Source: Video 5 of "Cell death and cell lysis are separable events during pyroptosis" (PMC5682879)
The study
The authors use time-lapse fluorescence microscopy to follow individual mouse bone marrow-derived macrophages after RodTox, a two-protein toxin (anthrax protective antigen plus LFn-PrgJ) that activates the NAIP2/NLRC4 inflammasome and caspase-1. They track membrane permeability, mitochondrial activity, cell movement and shape.

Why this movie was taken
To test the role of gasdermin D, a pore-forming protein cleaved by caspase-1. Wild-type GFP-expressing macrophages and non-fluorescent Gsdmd-/- macrophages were mixed 1:1, preloaded with TMRM, and given RodTox in the same well. Four labelled panels show the same field: Merged (DIC plus all colours, top left), TMRM (red, mitochondrial membrane potential, top right), Sytox Blue (blue, nucleic acid dye excluded by intact plasma membranes, bottom left) and GFP (green, cytosolic, marks wild-type cells, bottom right). 38 frames; no clock or scale bar is visible in the supplied frames, and the interval for this movie is not stated.

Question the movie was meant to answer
How do Sytox Blue, TMRM and GFP signals, movement and cell shape behave after RodTox in each genotype, and do the genotypes differ?

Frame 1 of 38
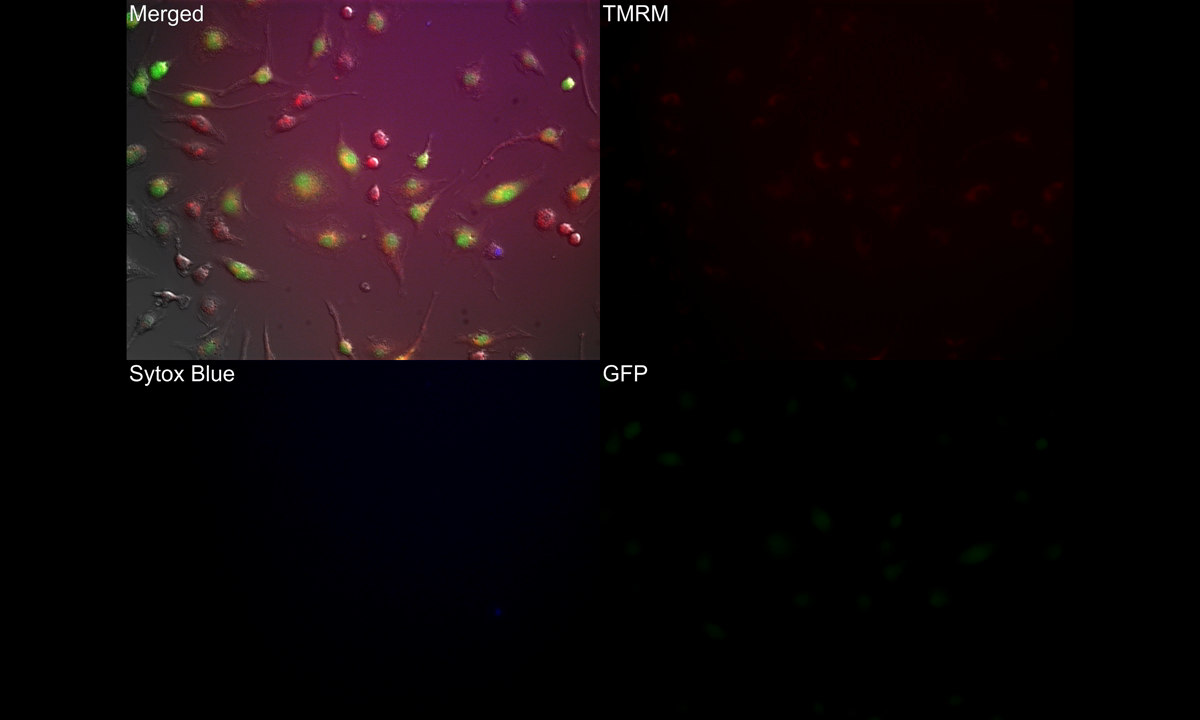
These bone marrow-derived macrophages carry a cytosolic alarm for bacterial secretion-system proteins. RodTox's protective antigen forms a channel that delivers LFn-PrgJ into the cytosol, where NAIP2 binds the PrgJ rod protein and NLRC4 assembles into an inflammasome that activates caspase-1. In other work, caspase-1 cleaves gasdermin D, whose N-terminal fragment forms pores in the plasma membrane. Ions and small molecules then cross, and GFP, being larger, may escape more slowly or only when the cell ruptures. Mixing genotypes in one well tests which steps need gasdermin D: Sytox Blue reports membrane permeability, TMRM loss reports mitochondrial depolarisation, and GFP retention reports whether wild-type cells hold their cytosol.

At the start, nearly all cells of both genotypes are intact and energised. Wild-type cells retain GFP, and TMRM lies around the nucleus in both populations, though uneven illumination makes its brightness hard to compare across the field. Many macrophages are spread or extend long processes, as expected of adherent, motile cells, while several GFP-negative cells are already rounded yet keep TMRM, so rounding alone does not mean death. One GFP-negative cell has a Sytox-positive nucleus; it is probably a pre-existing death, but it could be a knockout or a wild-type cell that lost its GFP.

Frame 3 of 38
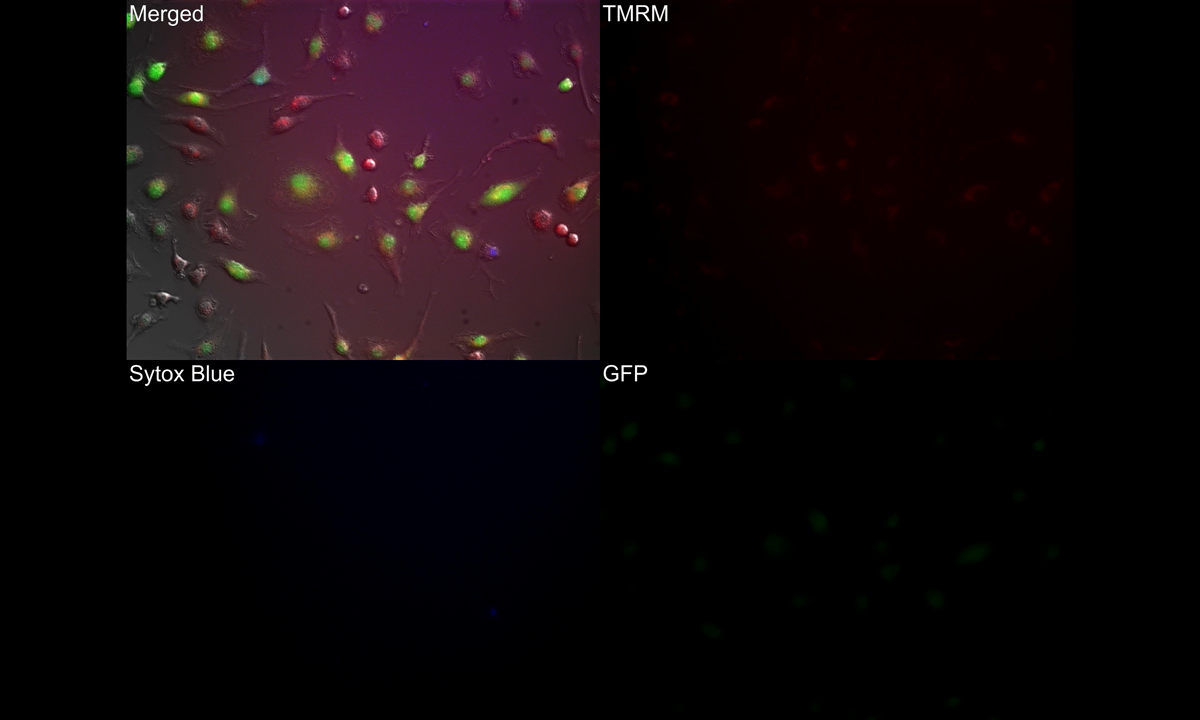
The first macrophage in this field to lose its membrane barrier after the movie begins is wild-type. A GFP-positive cell with long processes admits Sytox Blue by the second frame, and its nucleus is brighter by the third. It still holds visible GFP and its processes, so the membrane lets a small dye in before the cell loses most of its cytosolic protein or collapses. That fits gasdermin D pores, though a single cell cannot rule out an unrelated death. Its perinuclear TMRM falls to background over the same two frames, so the mitochondria depolarise at about the time the dye enters.

The other macrophages of both genotypes keep their mitochondrial potential. In the TMRM panel, Sytox-negative wild-type cells and GFP-negative cells hold a median of about 95% of their starting signal; they look dimmer in the merged view because its display is rescaled, not because they depolarise. No GFP-negative cell newly admits Sytox, but one wild-type entry is too few to establish a genotype difference.

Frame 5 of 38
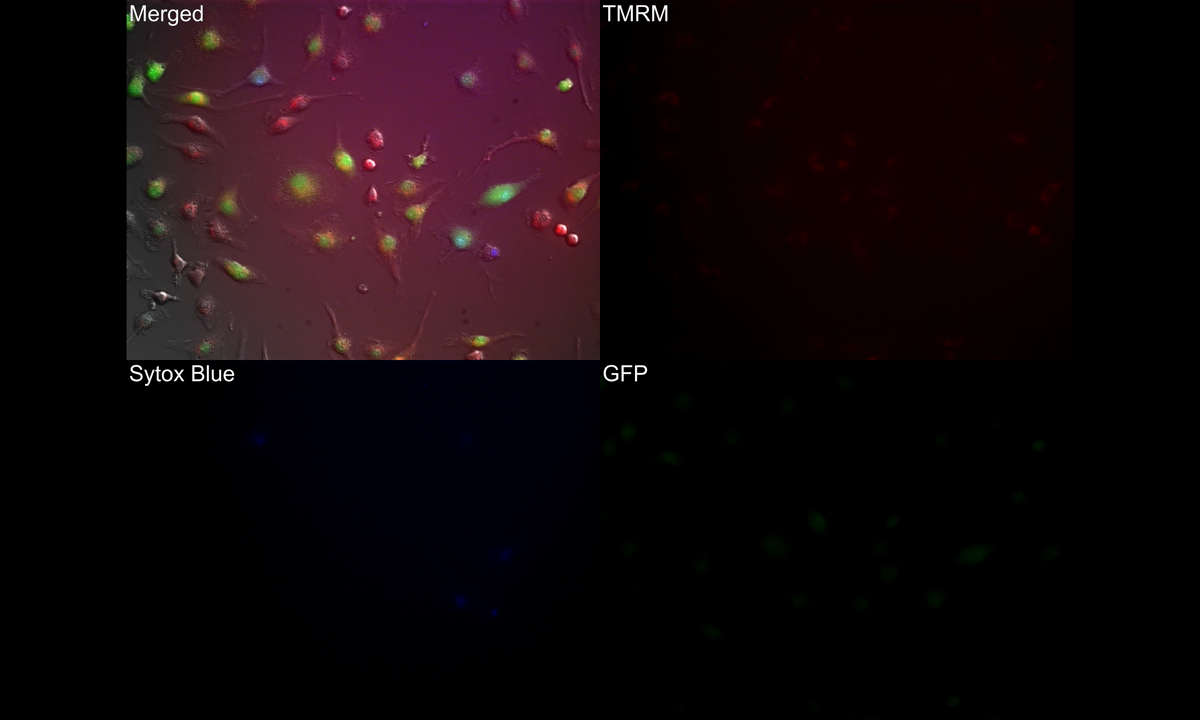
Gasdermin D-competent macrophages are now losing their membrane barrier one after another. Three more GFP-positive cells have admitted Sytox Blue, making four wild-type entries since the movie began, while no GFP-negative cell has newly done so. This strengthens the case for gasdermin D pores, and the staggered onset probably reflects cell-to-cell differences in toxin delivery or inflammasome assembly.

The large elongated wild-type cell shows the order best. Its TMRM fades as Sytox is only just detectable, then its nucleus stains clearly, so mitochondrial depolarisation and permeabilisation nearly coincide. Ion flux through the pores could collapse the potential, though caspase-1 might also damage mitochondria directly. The cell keeps its outline and most of its GFP, whereas the first permeabilised cell has dimmed in GFP, suggesting slower protein leakage.

Sytox-negative wild-type cells mostly still hold TMRM, and GFP-negative cells also remain energised. In one of two adjoining rounded GFP-negative cells, TMRM has already doubled, so a compact shape goes with polarised mitochondria, not with failing ones.

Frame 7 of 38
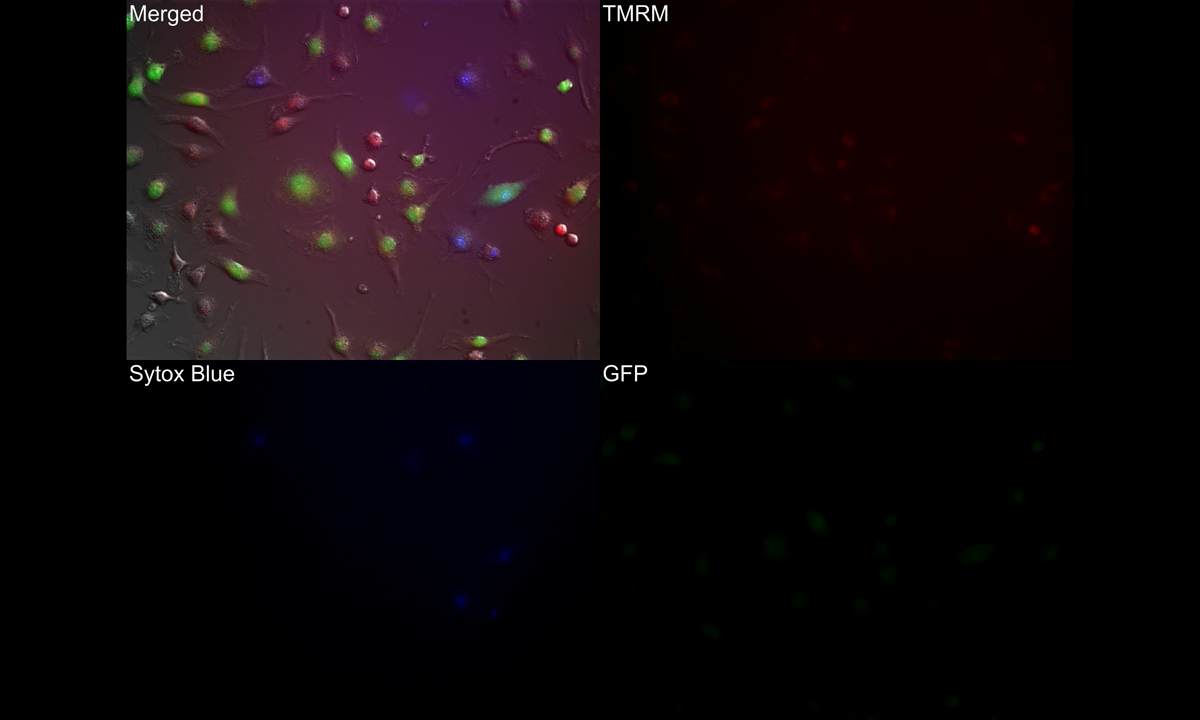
The permeabilised wild-type macrophages are now losing their cytosolic protein. Three of the four cells that had admitted Sytox Blue have little or no visible GFP left. In the one beside the pre-existing dead cell, GFP persists after Sytox entry, then disappears within about two frames. These cells keep flattened bodies and visible edges, so GFP can escape without complete disintegration. In other work gasdermin D rings average over 20 nm across [PMC6043855], wide enough for a protein of this size, though secondary rupture could also release it. The large elongated cell still holds GFP despite its stained nucleus, so leakage rates vary. A dead wild-type cell can now pass for a knockout, so genotype must be read before death.

The bright wild-type cell beside the rounded trio is partly depolarised: its TMRM has slipped to about half its starting level while it still excludes Sytox. Other Sytox-negative wild-type cells hold theirs. No attached GFP-negative cell newly admits Sytox; one blurred Sytox-positive object is probably a floating dead cell. The two adjoining rounded GFP-negative cells instead show two to three times their starting TMRM, the opposite of the wild-type change.

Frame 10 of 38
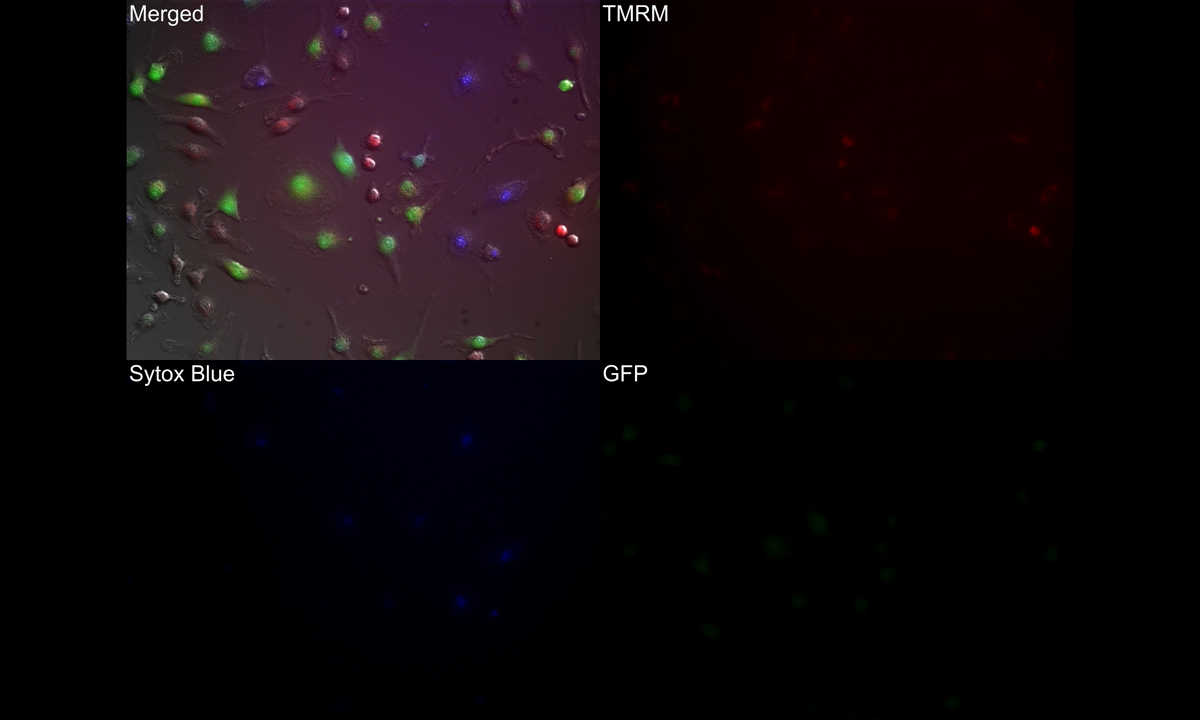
Gasdermin D-competent macrophages continue to permeabilise, and a larger second wave is now under way. The bright GFP-positive cell beside the rounded knockouts admits Sytox Blue first, the small branched one follows, and by now at least six more wild-type cells show nuclear Sytox. In nearly all of them TMRM collapses within about one frame of dye entry, including in the bright cell, whose potential had already been sliding. Depolarisation and membrane opening therefore still nearly coincide.

The large elongated cell holds GFP for several frames after Sytox entry, then loses nearly all of it within two, leaving a flattened, granular body. That delayed, rapid loss suggests a second step, perhaps pore enlargement or local rupture, rather than steady leakage alone.

Wild-type cells that still exclude Sytox can change shape, so they remain active. Attached GFP-negative cells keep TMRM and exclude Sytox, and in the adjoining rounded pair and the end cell of the rounded trio TMRM has climbed to about two to four times its starting level. A small Sytox-positive body that appears among cells near the field edge probably drifted in. The genotype difference is strengthening.

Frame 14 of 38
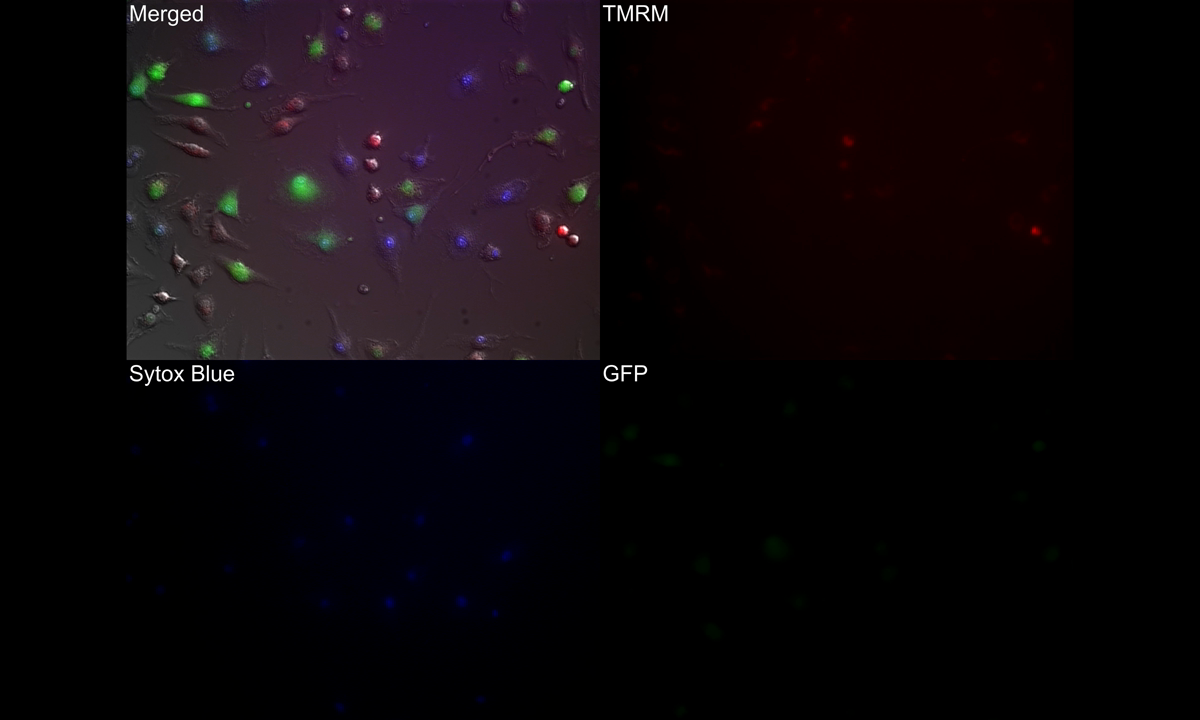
Gasdermin D-competent macrophages are now permeabilising in a cluster, with about twenty wild-type entries so far, and several lose their cytosol. The bright cell beside the rounded knockouts, the small branched cell and the long-tailed cell are all Sytox-positive and essentially emptied of GFP. A cell near the field edge goes from bright GFP and barely detectable Sytox to a stained, GFP-poor nucleus within about two frames. Others, including the large spread cell, show Sytox while GFP remains, so the delay before protein escape varies. The emptied cells stay attached and flattened.

Most of these cells depolarise within a frame of dye entry, but one wild-type cell near the rounded pair has lost about half its TMRM while still excluding Sytox, so depolarisation can lead. Small early pores passing ions before dye, or caspase-1 acting on mitochondria, could explain this. An elongated wild-type cell extends a GFP-filled process and leaves a small GFP-positive body, probably a shed fragment; its TMRM then collapses just as faint nuclear Sytox appears.

No attached GFP-negative cell newly admits Sytox. In rounded knockouts TMRM keeps rising, to about three to six times its start, and a spindle-shaped cell narrows as its TMRM begins to rise, so these cells still change shape.

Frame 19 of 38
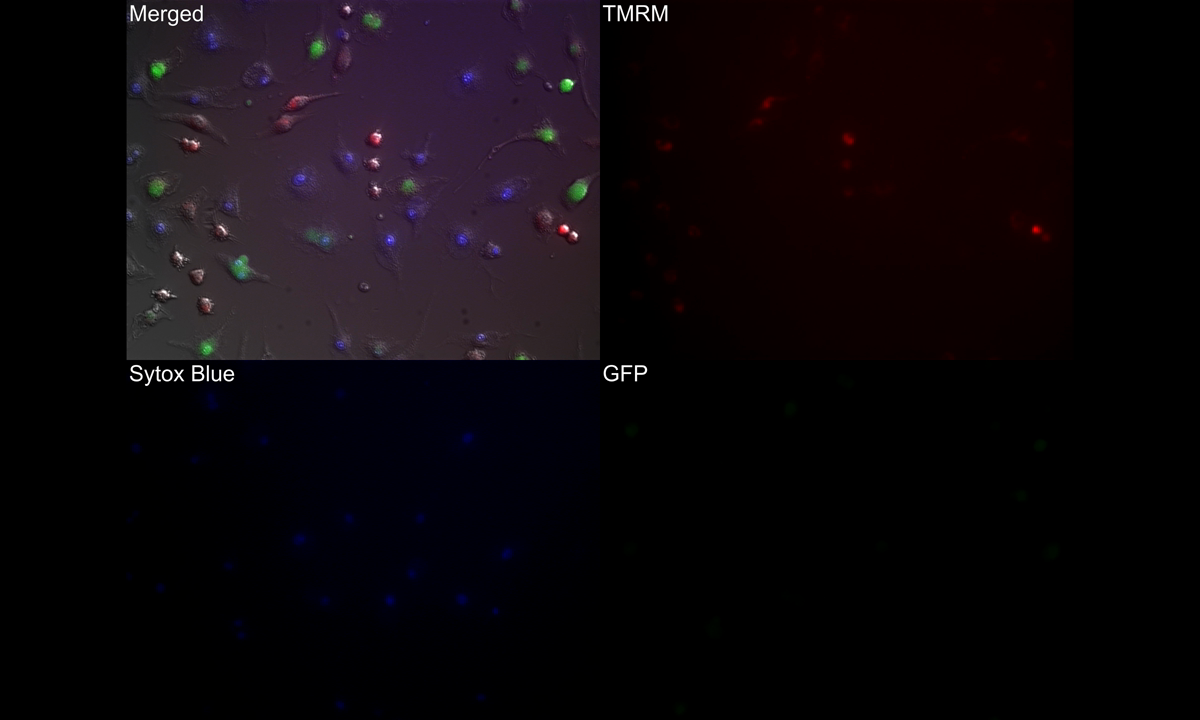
Two responses are now separating by genotype. Gasdermin D-competent macrophages keep opening and emptying: the large spread cell holds GFP while its nucleus takes up Sytox Blue, then loses nearly all of it within a single frame, leaving a flattened ghost. The bright elongated cell and a triangular neighbour empty within about two frames. This again suggests an abrupt second step, perhaps local rupture. Another cell shows two Sytox-stained nuclei and bulges outward while retaining GFP, consistent with osmotic swelling through small pores. The wild-type cell that was depolarising near the rounded pair has now lost most of its TMRM, yet keeps its GFP and excludes Sytox.

Several GFP-negative macrophages instead retract into compact, rough-edged bodies. They exclude Sytox, and their TMRM rises: 12 of 19 knockouts exceed one and a half times their starting signal, whereas unopened wild-type cells stay flat. Packing of mitochondria into a thicker cell may contribute, but already rounded knockouts brighten too, so hyperpolarisation or extra dye uptake is possible. The spindle cell's earlier narrowing now looks like the start of contraction. Knockouts thus appear to respond to the toxin; without a toxin-free control, stress remains possible. Other GFP-negative cells stay elongated.

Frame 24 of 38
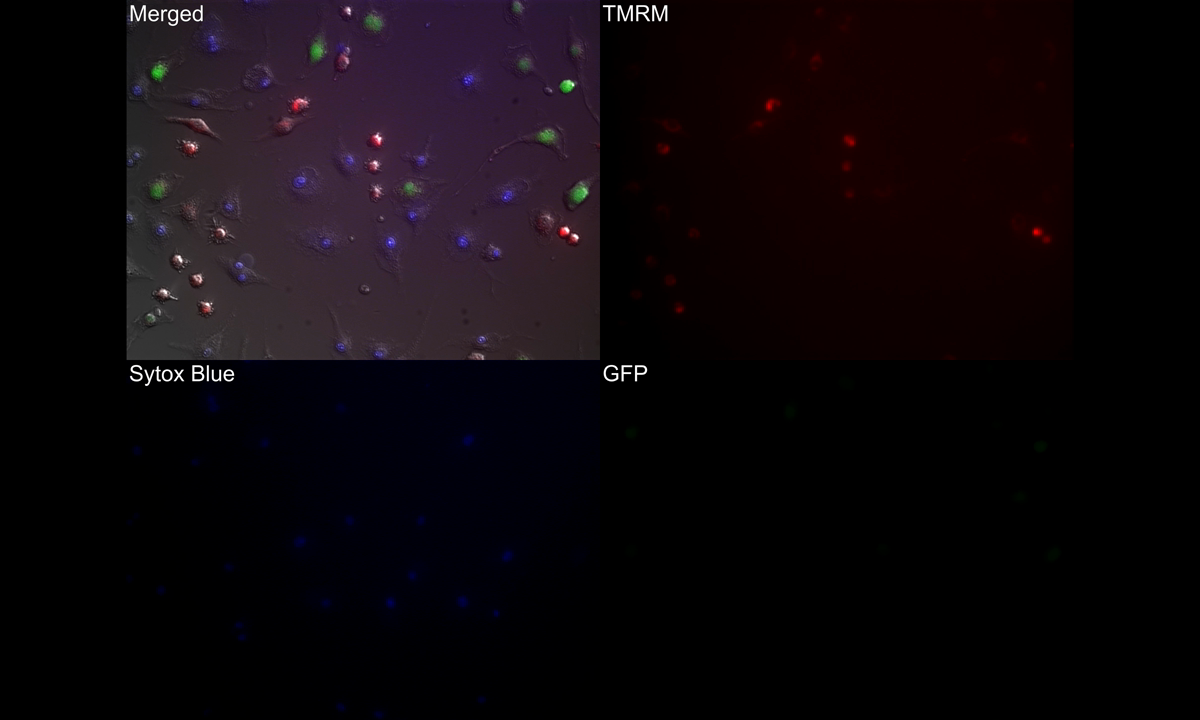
Gasdermin D-competent macrophages are now losing cytosol at different speeds, apparently without disintegrating. In the swollen cell with two stained nuclei, GFP drains from the body while the rounded membrane bulge stays filled. The bulge then empties within about two frames but keeps its outline, so escape through pores or a small tear fits better than the bulge bursting. A neighbouring Sytox-positive cell loses the last of a GFP signal that has been draining gradually for about ten frames, so the abrupt second step suggested earlier is not universal. A cell near the field edge also loses its GFP and now shows a faintly stained nucleus. Several wild-type cells still hold GFP, TMRM and their dye barrier.

More GFP-negative macrophages contract. One long cell pulls in its process within about three frames and becomes compact and rough-edged, while another near a dead neighbour shortens. Both exclude Sytox, and their TMRM climbs steeply. The median knockout signal is now nearly four times its start after background subtraction, against no rise in unopened wild-type cells, so brighter background is not the cause. Without gasdermin D, cells thus change shape while retaining their membrane barrier and mitochondrial potential, probably through another caspase-1-dependent route.

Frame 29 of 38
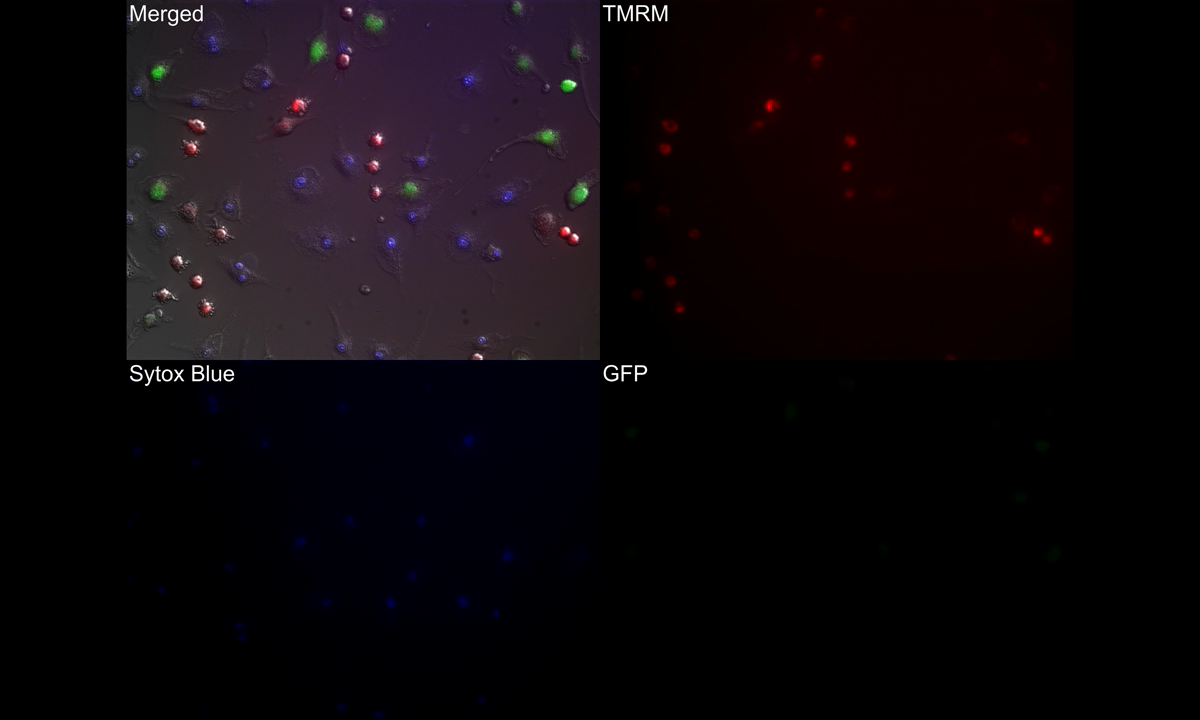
Membrane opening among gasdermin D-competent macrophages has paused. No wild-type cell gains nuclear Sytox Blue, and those still holding GFP at the start of the interval keep it. These holdouts mostly remain energised: their TMRM stays close to its starting level, including in the compact GFP-bright cell, so an intact membrane goes with polarised mitochondria. They may have received less toxin, or may be controlling caspase-1 or repairing pores. The exception is the wild-type cell near the rounded pair, whose TMRM had fallen to about a third: the perinuclear signal is now returning, while a faint haze in the Sytox channel spreads through its body. Recovery after brief, small-pore leakage is one possible explanation. The emptied cells persist as flattened, attached remains.

Gasdermin D-deficient macrophages keep contracting. A second spindle cell, beside the one that contracted earlier, stays elongated for about two frames, then pulls in its ends within roughly two and becomes compact and rough-edged. It excludes Sytox, and its TMRM about doubles to a clear ring around the nucleus. The rise begins while the cell is still long, so packing alone cannot explain it. The quick retraction suggests active cytoskeletal contraction or adhesion loss without membrane opening.

